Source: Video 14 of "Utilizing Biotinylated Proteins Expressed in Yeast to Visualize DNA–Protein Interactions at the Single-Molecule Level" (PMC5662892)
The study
The authors biotinylate Avi-tagged budding yeast proteins in vivo with the ligase BirA, purify them, label them with streptavidin-coated quantum dots (Qdot705) and image them with DNA by TIRF microscopy in a flow cell. No cells are in view.

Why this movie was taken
It belongs to the experiments with the origin recognition complex (ORC, biotinylated on Orc1). The substrate is lambda DNA of about 50 kb carrying two inserted yeast replication origins, ARS1 and ARS609. From the file order it is most likely the merged view of the inverted arrangement, with DNA tethered to the coverslip by the right end of lambda; the other tethering orientation cannot be fully excluded. Green: DNA stained with SYTOX Orange (532 nm laser). Red: Qdot705 used to label ORC (405 nm laser). 0.5 nM ORC-Qdot was introduced and excess washed out; buffer flows at 100 µl/min, left to right in the paper's set-up scheme. Methods give 100 ms exposure and 100 ms interval; no clock is printed. 21 frames; scale bar 10 µm.

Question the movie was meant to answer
Where are the ORC-Qdot signals relative to the stretched DNA molecules, and how do both behave over time under flow?

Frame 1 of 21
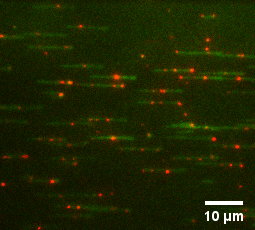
ORC, the six-subunit complex that marks yeast replication origins, is sitting on single DNA molecules here, with no cells, nucleosomes or other replication factors in view. In the cell, ORC binds ATP and recognises the consensus sequence within an ARS, then works with Cdc6 and Cdt1 to load the Mcm2-7 helicase. Each roughly 50 kb lambda DNA carries two such sites, ARS1 and ARS609, and is held to the glass at one end, most likely its right end, while flow pulls out the rest. The experiment asks where ORC settles and whether it stays there once free protein is washed away.

Many DNAs are already extended in parallel to about 11–13 µm, shorter than the roughly 17 µm contour expected for 50 kb of B-form DNA, so drag straightens them only partly. ORC-Qdots are already bound, commonly one to three spots per DNA. The commonest place is just beyond mid-length, about 50–62% of the visible DNA from its upstream end, as a preferred site might give; others sit about a third of the way along or near the ends. Some DNAs carry three or more, so not all ORC can be at the two origins; the extra spots may be ORC on origin-like or non-specific sequence, or overlapping DNAs. Spots with no visible DNA are probably Qdots stuck to the surface, or ORC on DNA too dim to see. Unusually bright spots could hold several Qdots. One frame cannot show binding stability or sliding.

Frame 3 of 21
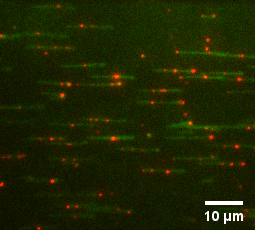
ORC is staying on the DNA and riding with it: over these frames, probably about 0.2 s if none were skipped, the same main ORC-Qdots remain on the same molecules. Those near the downstream ends shift by roughly 0.4–0.9 µm, some forward and some back, while many spots nearer the upstream ends hardly move; on one molecule the two outer complexes recoil by about 0.5 and 0.8 µm and the inner ones barely move. This fits DNA tethered upstream, because drag-generated tension is highest at the tether and falls towards the free end, leaving that end to fluctuate thermally. Some outer complexes also swing 0.4–0.5 µm across the flow, which sliding along the DNA would not produce. The mixed directions argue against a common change in flow or stage drift, and ORC need not be sliding.

Several spots without visible DNA stay fixed, as expected for Qdots stuck to glass. One near the upstream edge of the field moves about 1 µm upstream and part of the way back, as ORC would at the free end of a very faint DNA entering from outside the field. Faint spots that come and go could reflect Qdot blinking or motion out of the TIRF layer, so they are not evidence of ORC binding or release.

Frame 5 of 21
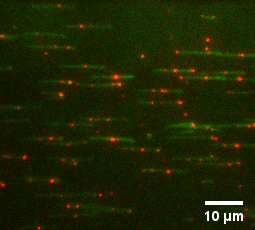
ORC is still being carried by DNA whose loose end stretches and recoils, and one molecule now shows this particularly well. On a DNA with three ORC-Qdots, all three shift upstream, by about 0.3, 0.5 and 1 µm from the most upstream to the most downstream. That graded shift is what recoil of an upstream-tethered polymer should give if ORC keeps its place along the sequence; independent sliding would not normally produce it.

Near another free end, one bright spot lengthens and then shows two lobes. Two neighbouring ORC-Qdots drawn apart would look like this, but so would a single spot on a loose end that moves a few tenths of a micrometre during the 100 ms exposure; only spots near free ends do it clearly, which favours motion. Elsewhere, elongated end signals become compact, consistent with the same blur.

One mid-DNA spot brightens while another fades. With free protein washed out, blinking is the likelier cause, though release remains possible for the second. Isolated surface spots stay put, ruling out stage drift.

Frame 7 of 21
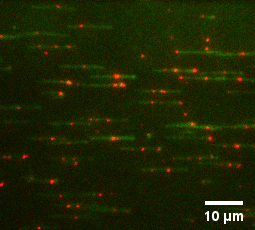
The DNA's free ends keep stretching and recoiling, and ORC still travels with them. On one molecule with a close pair of ORC-Qdots near its downstream end, the outer signal moves downstream by about 0.7 µm and the inner by about 0.4 µm, nearly all of it in the last frame step. This graded extension mirrors the earlier recoil, as expected if both complexes keep their place on the sequence. Another DNA's two ORC signals dip upstream and return within two frames, the outer one further, which points to elastic fluctuation rather than sliding. Elsewhere a double signal near a free end draws into one compact spot as it recoils about 1 µm.

New mid-DNA signals appear on two molecules while others dim. With free ORC washed out, Qdots returning from a dark state are likelier than fresh binding. Isolated spots with no visible DNA fade too, so fading alone does not show ORC leaving DNA. The Qdots visible at any instant may therefore undercount bound ORC.

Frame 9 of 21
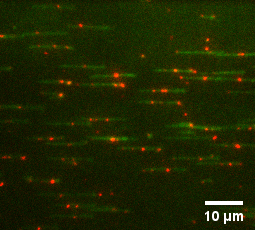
ORC still moves with its DNA, and here the stained DNA itself supports this. On one molecule with three ORC-Qdots, the free DNA end extends downstream by about 1 µm, mostly in the last frame step, while the ORC signals upstream of it advance only about 0.1–0.4 µm, the innermost least. That gradient is expected if complexes hold their places as the slack end pays out.

The largest ORC shift, about 1.3 µm downstream, is by a complex near another DNA's free end. It advances in two similar steps; extension of that end probably explains it, but the DNA is too faint there to exclude sliding. Meanwhile the outermost ORC on a nearby molecule recoils about 0.4 µm and its inner partner stays put, so each DNA fluctuates independently.

Another compact end signal lengthens into two lobes along a diagonal, so the loose end probably swung during the exposure; neighbouring ORC-Qdots are not needed to explain it. A dim signal brightens beside a fixed neighbour while others fade, still best explained by blinking. No ORC can be seen leaving its DNA.

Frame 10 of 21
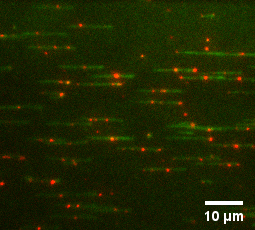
ORC keeps its place on each DNA while the free ends relax or extend independently. The clearest case is a molecule with an inner ORC-Qdot and a close downstream pair: its stained free end retracts by about 1 µm, yet the complexes move upstream by only about 0.1–0.3 µm. On another DNA the outermost ORC recoils by about 0.6 µm and its inner neighbours by about 0.3 µm, the same tether-to-end gradient. ORC at the end of a faint DNA snaps back about 1.1 µm in this single step, the size and speed of thermal recoil. Nearby, on overlapping DNAs, two complexes instead move downstream, and isolated surface spots stay put, so the flow has not changed overall.

The two-lobed signal near one free end becomes compact and brighter at its peak without gaining total signal, as expected if a loose end simply moved less during this exposure. The close pair on the first molecule stays resolved at about 0.8 µm apart, so those are two separate ORC-Qdots. Another bright end cluster dims sharply but remains on its DNA; some of several Qdots probably blinked off, although partial ORC release cannot be excluded.

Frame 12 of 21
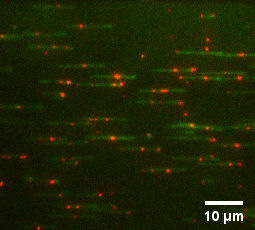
ORC keeps its position on DNA whose loose end also swings sideways, as some ends have done from the start. On one molecule the outermost complex moves about 0.4–0.5 µm across the flow and swings back by slightly more in the next frame, while its inner partner shifts only about 0.2 µm. Sliding runs along the DNA and would not produce this, whereas a floppy, low-tension free end would. The molecule with an inner ORC and a close downstream pair, whose end had retracted, now pays out roughly 0.8 µm again over two steps, yet its complexes advance only about 0.1–0.3 µm.

Compact signals near several free ends become elongated or two-lobed, including the outer one on the swinging DNA. They may be neighbouring ORC-Qdots pulled apart, though movement during exposure is enough to smear one Qdot.

The end cluster that had just dimmed brightens again within one frame, as a blinking Qdot would and as release of ORC would not. Two signals on overlapping DNAs also dim for one frame and then wholly or partly recover near the same place. Others stay dim, so their loss remains ambiguous.

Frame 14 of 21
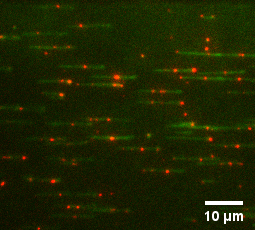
ORC still keeps its place while each DNA's loose end stretches, recoils and swings separately. On a molecule carrying three ORC-Qdots, the outermost complex moves about 0.6 µm downstream in the first step, while its neighbour advances only 0.1–0.2 µm. The DNA with an inner ORC and a close downstream pair, which had just extended, draws its free end back about 1 µm over both steps, yet its complexes shift no more than a few tenths. Repeated reversals on one molecule fit thermal fluctuation of a tethered polymer better than sliding. Sideways swings also recur: one outer ORC on overlapping DNAs moves about 0.8 µm across the flow.

Several elongated or two-lobed end signals become compact without leaving their DNA. One also looks brighter, as expected if two Qdots converge, but a single Qdot smearing less would look similar. A dim mid-DNA signal appears and others weaken, still most likely blinking. No detached ORC is seen.

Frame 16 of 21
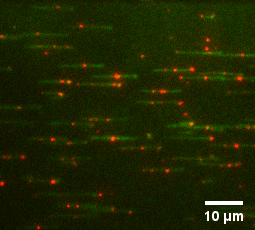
ORC continues to hold its place as each DNA's loose end stretches or recoils independently. On one molecule with a mid-length ORC-Qdot, the stained free end retracts by roughly 0.8–0.9 µm over two steps and the complex follows by about half as much, as expected if ORC stays put on a recoiling, upstream-tethered polymer. On a brightly stained DNA, the free end instead pays out about 1 µm while its mid-length complex advances only about 0.2 µm. Elsewhere an outermost ORC moves downstream by about 1 µm, mostly in the last step, while its inner neighbour stays still; end extension probably explains this, but the DNA there is too faint to exclude sliding.

Some compact end signals become two-lobed again, consistent with neighbouring Qdots or blur. One ORC signal on a faint DNA fades almost completely, while another brightens on a different DNA. Blinking remains likeliest, although the fading signal could also be ORC release.

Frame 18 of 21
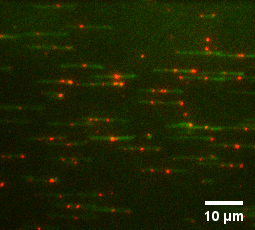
Most ORC still rides with its DNA, but one complex now appears to move along it. On a molecule with four ORC-Qdots, the faint signal nearest the tether, where DNA hardly fluctuates, advances about 0.4 µm downstream over these two steps while its next neighbour stays put and the outer two drift slightly upstream. Stretching of tethered DNA moves outer complexes more than inner ones, so it cannot produce this; sliding of that ORC is the likeliest cause. No second DNA is visible there, although a faint overlapping molecule cannot be ruled out.

Elsewhere complexes hold their places. On one DNA the most upstream ORC stays fixed, and a close downstream pair advances about 0.4 and 0.6 µm as the slack end pays out. On another, the outermost ORC smears diagonally, then becomes compact about 0.5 µm downstream and 0.5 µm sideways while its inner neighbour stays still. On a third, all the signals smear along the flow together for one frame, so the whole outer DNA moved during that exposure. A bright complex on overlapping DNAs stands clear of a faint, fixed neighbour that was already there in earlier frames.

A signal on a faint DNA fades out, a mid-DNA signal brightens and a surface-stuck Qdot dims for two frames, so blinking remains likeliest for these changes.

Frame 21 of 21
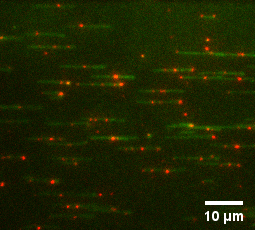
One ORC goes on moving along its DNA to the end of the movie, while the others hold their order and the loose ends keep recoiling and swinging. The faint complex near the tether advances another 0.3 µm or so; since the first frame it has gone about 1.1 µm downstream, mostly in the last six frames, and its distance to the unmoved next complex has shrunk from about 2.7 to 1.7 µm. That is roughly 3–4 kb in about 2 s. Other single-molecule work finds that yeast ORC diffuses along DNA at about 1 kbp² per second until an origin halts it (PMC7998030), so such a step is plausible, though drag from the flow on the Qdot may bias it.

Elsewhere motion follows the DNA. On a molecule with three ORC-Qdots near its free end, all three retreat, mostly in one step, by about 0.4, 0.5 and 0.8 µm from the innermost outward. Another DNA's outermost ORC edges downstream, then snaps back about 0.7 µm while its inner partner stays still. A third end complex swings about 0.8 µm sideways as it advances.

A close bright pair dims together in the last step, and isolated spots change brightness too, so blinking still fits best. Over these 21 frames most ORC appears stably bound, with one probable slider and no clear release. About 2 s is too brief to measure its lifetime.

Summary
ORC, which marks yeast replication origins, mostly stays in place on single tethered lambda DNAs here after free protein is washed away. In cells it helps load the Mcm2-7 helicase, but that step is not tested. From frame 1, DNAs are pulled to about 11–13 µm, most carrying one to three ORC-Qdots. Over 21 frames, about 2 s if none were skipped (no clock), motion grows along each DNA: ORC jitters by about 0.03–0.06 µm (standard deviation along the flow) nearer the tether, 0.12 µm near mid-length and 0.3 µm at the free end, with single shifts of up to about 1.3 µm. Graded recoil, extension and sideways swings are present from the first frames and stay similar throughout. They fit ORC held in place on DNA whose low-tension end fluctuates thermally, each molecule independently. One complex breaks the pattern: near its tether it moves about 1.1 µm downstream, mostly after frame 15, while its neighbours stay put, so it is probably sliding. Signals dim and return, most likely from Qdot blinking, and no clear release is seen.

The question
Mostly answered for position, partly for behaviour. Most ORC-Qdots lie on stretched DNA; a few isolated spots are probably stuck to glass (frame 1). Of 20 DNAs measured, 14 carry a signal at about 50–62% of the visible length from the upstream end and six carry one at about a third, while others lie near the free end. Two favoured places are what two inserted origins might give, but the extra signals mean binding is not confined to ARS1 and ARS609. Both keep this arrangement to frame 21: DNA stays extended while its free ends stretch, recoil and swing, and ORC moves with it in order (frames 5, 7, 12 and 21), apart from one probable slider (frames 16 to 21). Faint free ends leave some sliding or release unexcluded, and about 2 s is too short to measure ORC lifetime.

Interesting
1. ORC favours places at about 0.55 and 0.34 of the visible DNA here. In the companion merged movie, presumably tethered by the other end, most DNAs again carry ORC near the middle, but the second place is at about 0.7–0.8. A near-central origin and a second one mirrored by inversion would give this. Confidence is moderate, because numbers are small, stretching is uneven and the orientations are inferred. Map positions on DNA with either origin deleted.

2. One ORC near a tether moves about 1.1 µm, roughly 3–4 kb, towards a static neighbour (frames 1 to 21). Yeast ORC is known to diffuse along DNA and to stop at origins (PMC7998030). Confidence is moderate: the Qdot is dim, it is one case, and an unseen second DNA is possible. Record for minutes at several flow rates: diffusion should reverse direction, whereas drag should scale with flow.

3. One DNA only about 3 µm long keeps ORC at or near both ends throughout (frames 1 to 21). Its downstream ORC still swings sideways, so that end is probably not pinned; a broken fragment or DNA looped by ORC fits better. Confidence in the observation is good, in any cause low. Vary or reverse the flow, then remove ORC with high salt: only looped DNA should lengthen.

